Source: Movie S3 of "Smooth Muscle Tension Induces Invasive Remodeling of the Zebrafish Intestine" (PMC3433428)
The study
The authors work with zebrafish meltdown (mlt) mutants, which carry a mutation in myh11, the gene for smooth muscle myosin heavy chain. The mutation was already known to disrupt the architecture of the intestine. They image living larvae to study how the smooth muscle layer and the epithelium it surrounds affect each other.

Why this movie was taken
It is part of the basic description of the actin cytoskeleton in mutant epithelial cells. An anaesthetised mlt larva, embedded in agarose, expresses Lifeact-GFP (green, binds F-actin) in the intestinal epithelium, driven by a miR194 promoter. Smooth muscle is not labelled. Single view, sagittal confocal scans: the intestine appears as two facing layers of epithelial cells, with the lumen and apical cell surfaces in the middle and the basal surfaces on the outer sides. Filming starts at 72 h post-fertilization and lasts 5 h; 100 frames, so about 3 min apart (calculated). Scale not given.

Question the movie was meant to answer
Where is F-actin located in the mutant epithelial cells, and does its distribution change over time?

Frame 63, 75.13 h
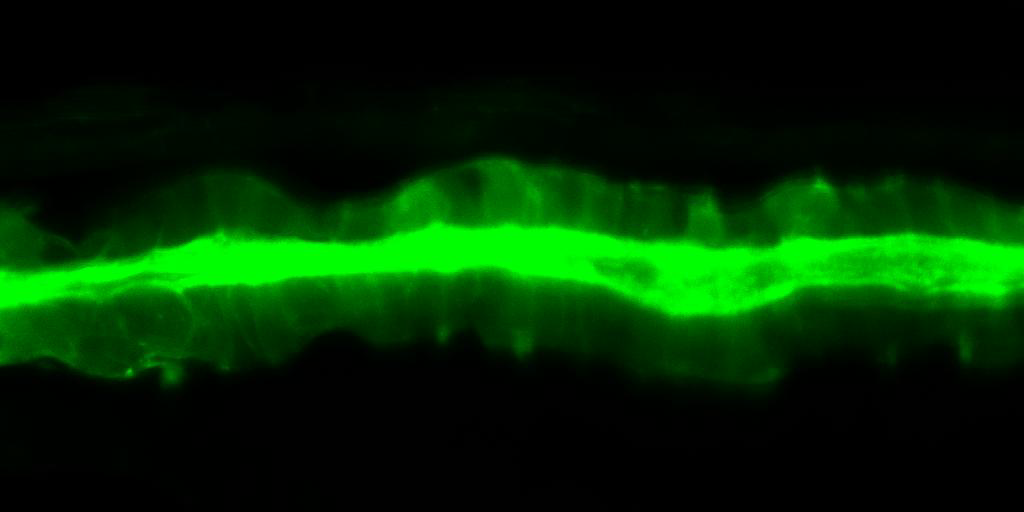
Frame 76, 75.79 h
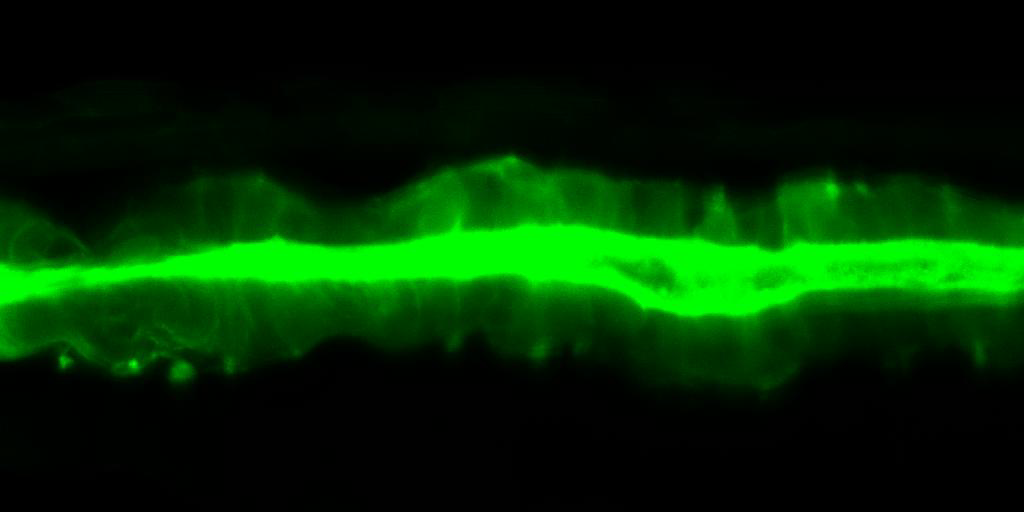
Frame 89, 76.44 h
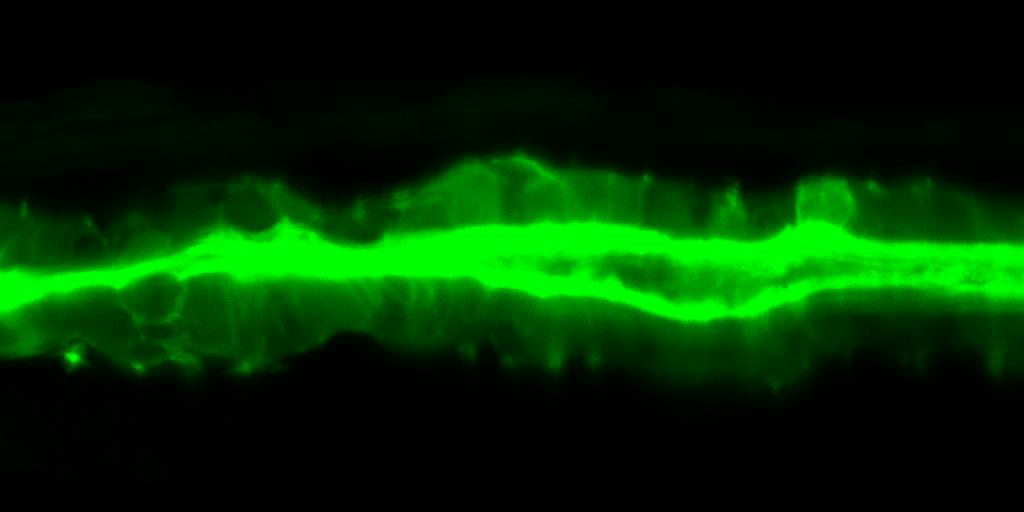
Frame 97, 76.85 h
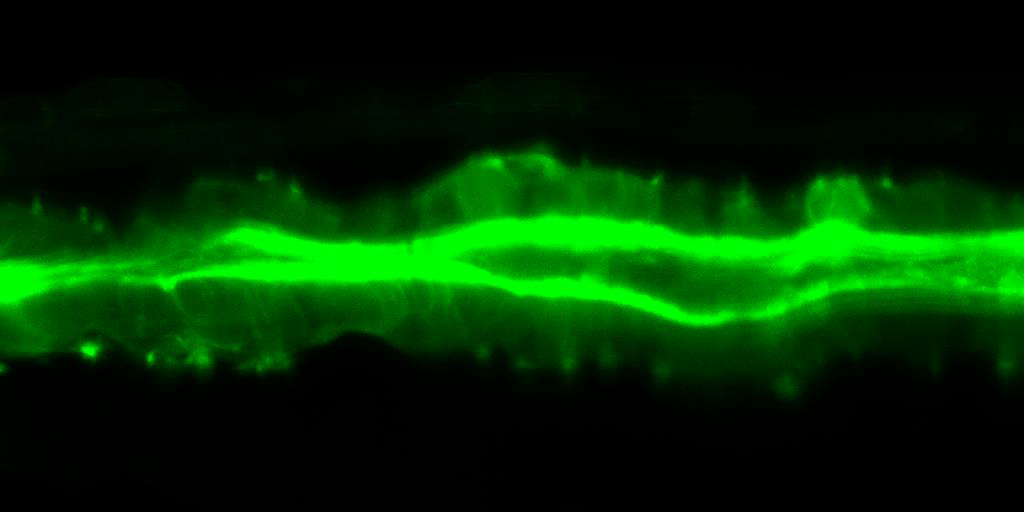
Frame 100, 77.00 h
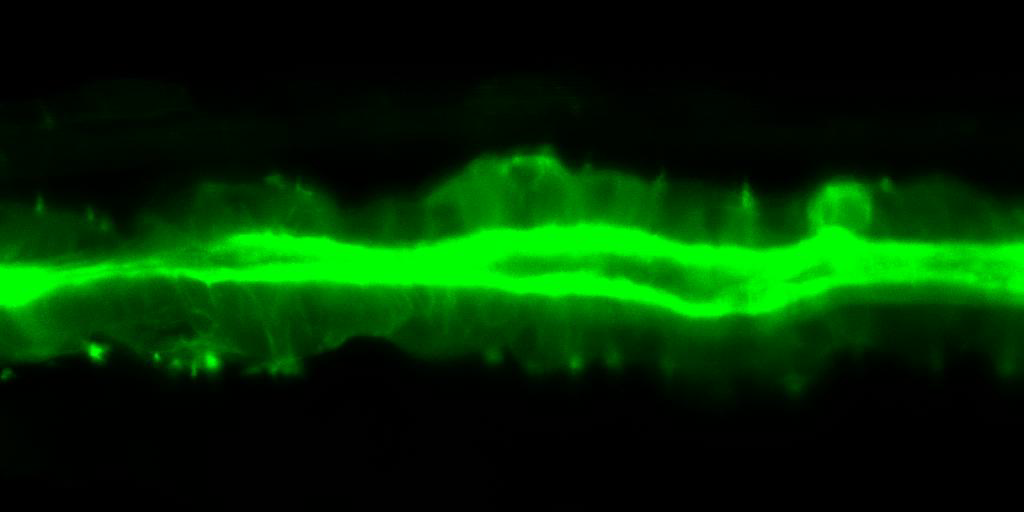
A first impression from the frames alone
Facing notches line up across the tube, with the lumen pinched at the same level: a possible local muscle ring. Seen: from about 75.1 h the basal margins of both layers dip inward at nearly the same axial position. By 76.24 to 76.44 h the layer of the central bulge is very thin there. When the apical belts separate at 76.85 h, they stay together around this level and diverge on either side. At 72 h the indentations were shallower and less well aligned. A tilting plane need not thin both layers at one level, so a ring-like constriction is a fair inference. The densest foci lie beside this waist rather than in it, which would fit tissue being displaced or matrix stretched at its edge. The notes describe folds but not this paired geometry.

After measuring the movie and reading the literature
A mutant gut pinched at one level
In one zebrafish gut with faulty muscle myosin, dents on the two sides come to face each other over five hours; the pinch was there from the start and barely changes width while the gut beside it widens, and muscle, unlabelled here, is seen filling such dents in two other mutant movies.

What cannot be said comes first. Muscle is unlabelled in this movie, there is one optical plane, and nobody relaxed or cut the muscle; a ring at this waist is therefore inferred. Active closing during the film is contradicted by the measurements.

The geometry the first reader saw is there. At one level of one mutant gut, the upper and lower basal notches begin about 46 px apart and from about frame 61 lie within a few pixels of each other; both deepen. When the apical belts part at frames 97-98, they remain together at this level. Some of the alignment is the upper layer sliding along.

The waist was not made during the film. It is present at 72 h, and followed as it slides it goes from 124 to 129 px, while its flanks widen by 19 %. Its depth is thus relative. Of four narrowings traced in this gut, two hold while their flanks widen, one widens with them and one narrows. The wild-type gut in S6 widens too, and its two dips widen with it, so widening itself is not a mutant trait. Whole-tube width variability is no higher in the mutant than in wild type. The upper layer thins at the waist, the lower hardly, and the apical band there becomes thicker rather than thinner. Actin foci flank the waist along the upper edge, but only on one side along the lower.

Support for muscle comes from other larvae. S10 (72 hpf) has one clear pair of muscle wedges in facing notches. In S8 (76 hpf), 5 of 5 necks between bulges have above-median muscle on both sides, against 0 of 7 bulge positions, with partly interdependent scores. Matching of upper and lower muscle along S10 beats a shift null in only 1 of 4 frames. S4 and S5 give no clean pair. In the paper's Figures 3H and S1D, blocking invasion with tks5 knockdown leaves a much straighter mutant gut, so invasion may shape the contour as well.

The source paper attributes distorted architecture to slow tonic muscle contraction and displays both the muscle-lined necks and the facing wedges in Figure 6D-H. It detected no contraction at 72 hpf and argued for raised resting tone. A muscle-held waist fits (about 0.6); active shortening here is unlikely (about 0.1). What remains new is small: the width and alignment course of a single waist. Labelled muscle in z-stacks, with and without Sma knockdown, would decide.

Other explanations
1) Pre-existing fold or anatomical neck without abnormal tone, p about 0.22. For: present at frame 1; WT S6 has a persistent shallower neck. Against: WT dips widen with the gut and keep their ratio, this one does not; muscle fills such notches in two other mlt movies.
2) Plane tilting or curving, p about 0.08. For: single plane, intensity jump at frames 4-6. Against: both edges stay traceable and the closed belts stay in section. Not excludable without z.
3) Invasive remodelling shaping the contour, p about 0.1. For: tks5 knockdown straightens the mlt gut. Against: the waist precedes the basal foci, and upper-edge foci are fewest there.
4) Layers sliding into register: a contributor to alignment. For: about 60 px upper drift. Against as sole cause: notches stay together for about 40 frames and both deepen.
5) Threshold or brightness artefact: rejected for the late alignment.

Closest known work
Nearest opened: PMC3433428 (source) - same mutant, tonic contraction, muscle-filled necks and facing wedges displayed; left as new is only the width and alignment course of one waist in S3. PMC4892660 (opened, passages): mlt Myh11 causes slow tonic contraction of newly formed intestinal muscle; no local waist tracked in the passages read. Abstracts only: PMC13553195 / PMC12424636 (lizard lung epithelium pushed by fluid pressure through a muscle mesh; same idea of muscle holding while epithelium bulges, other organ); PMC13035062 (medaka mypt1 intestinal atresia, epithelial actomyosin).

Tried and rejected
Fixed-threshold outlines (drift with brightness). Wide-window notch tracking before frame ~55. Whole-tube width variability: higher in WT S6 (0.13-0.20) than in mlt S3 (0.09-0.15), so it does not separate them and goes against a simple 'mlt is more pinched' measure. 'Waists hold, neighbours swell' as a general mlt rule: 2 of 4. Swelling as mutant-specific: WT swells too. S10 top-bottom muscle correlation as proof of rings: beats the shift null in 1 of 4 frames; S10 width-muscle correlation circular. Percent change at fixed x mixes sliding with widening; replaced by tracking.

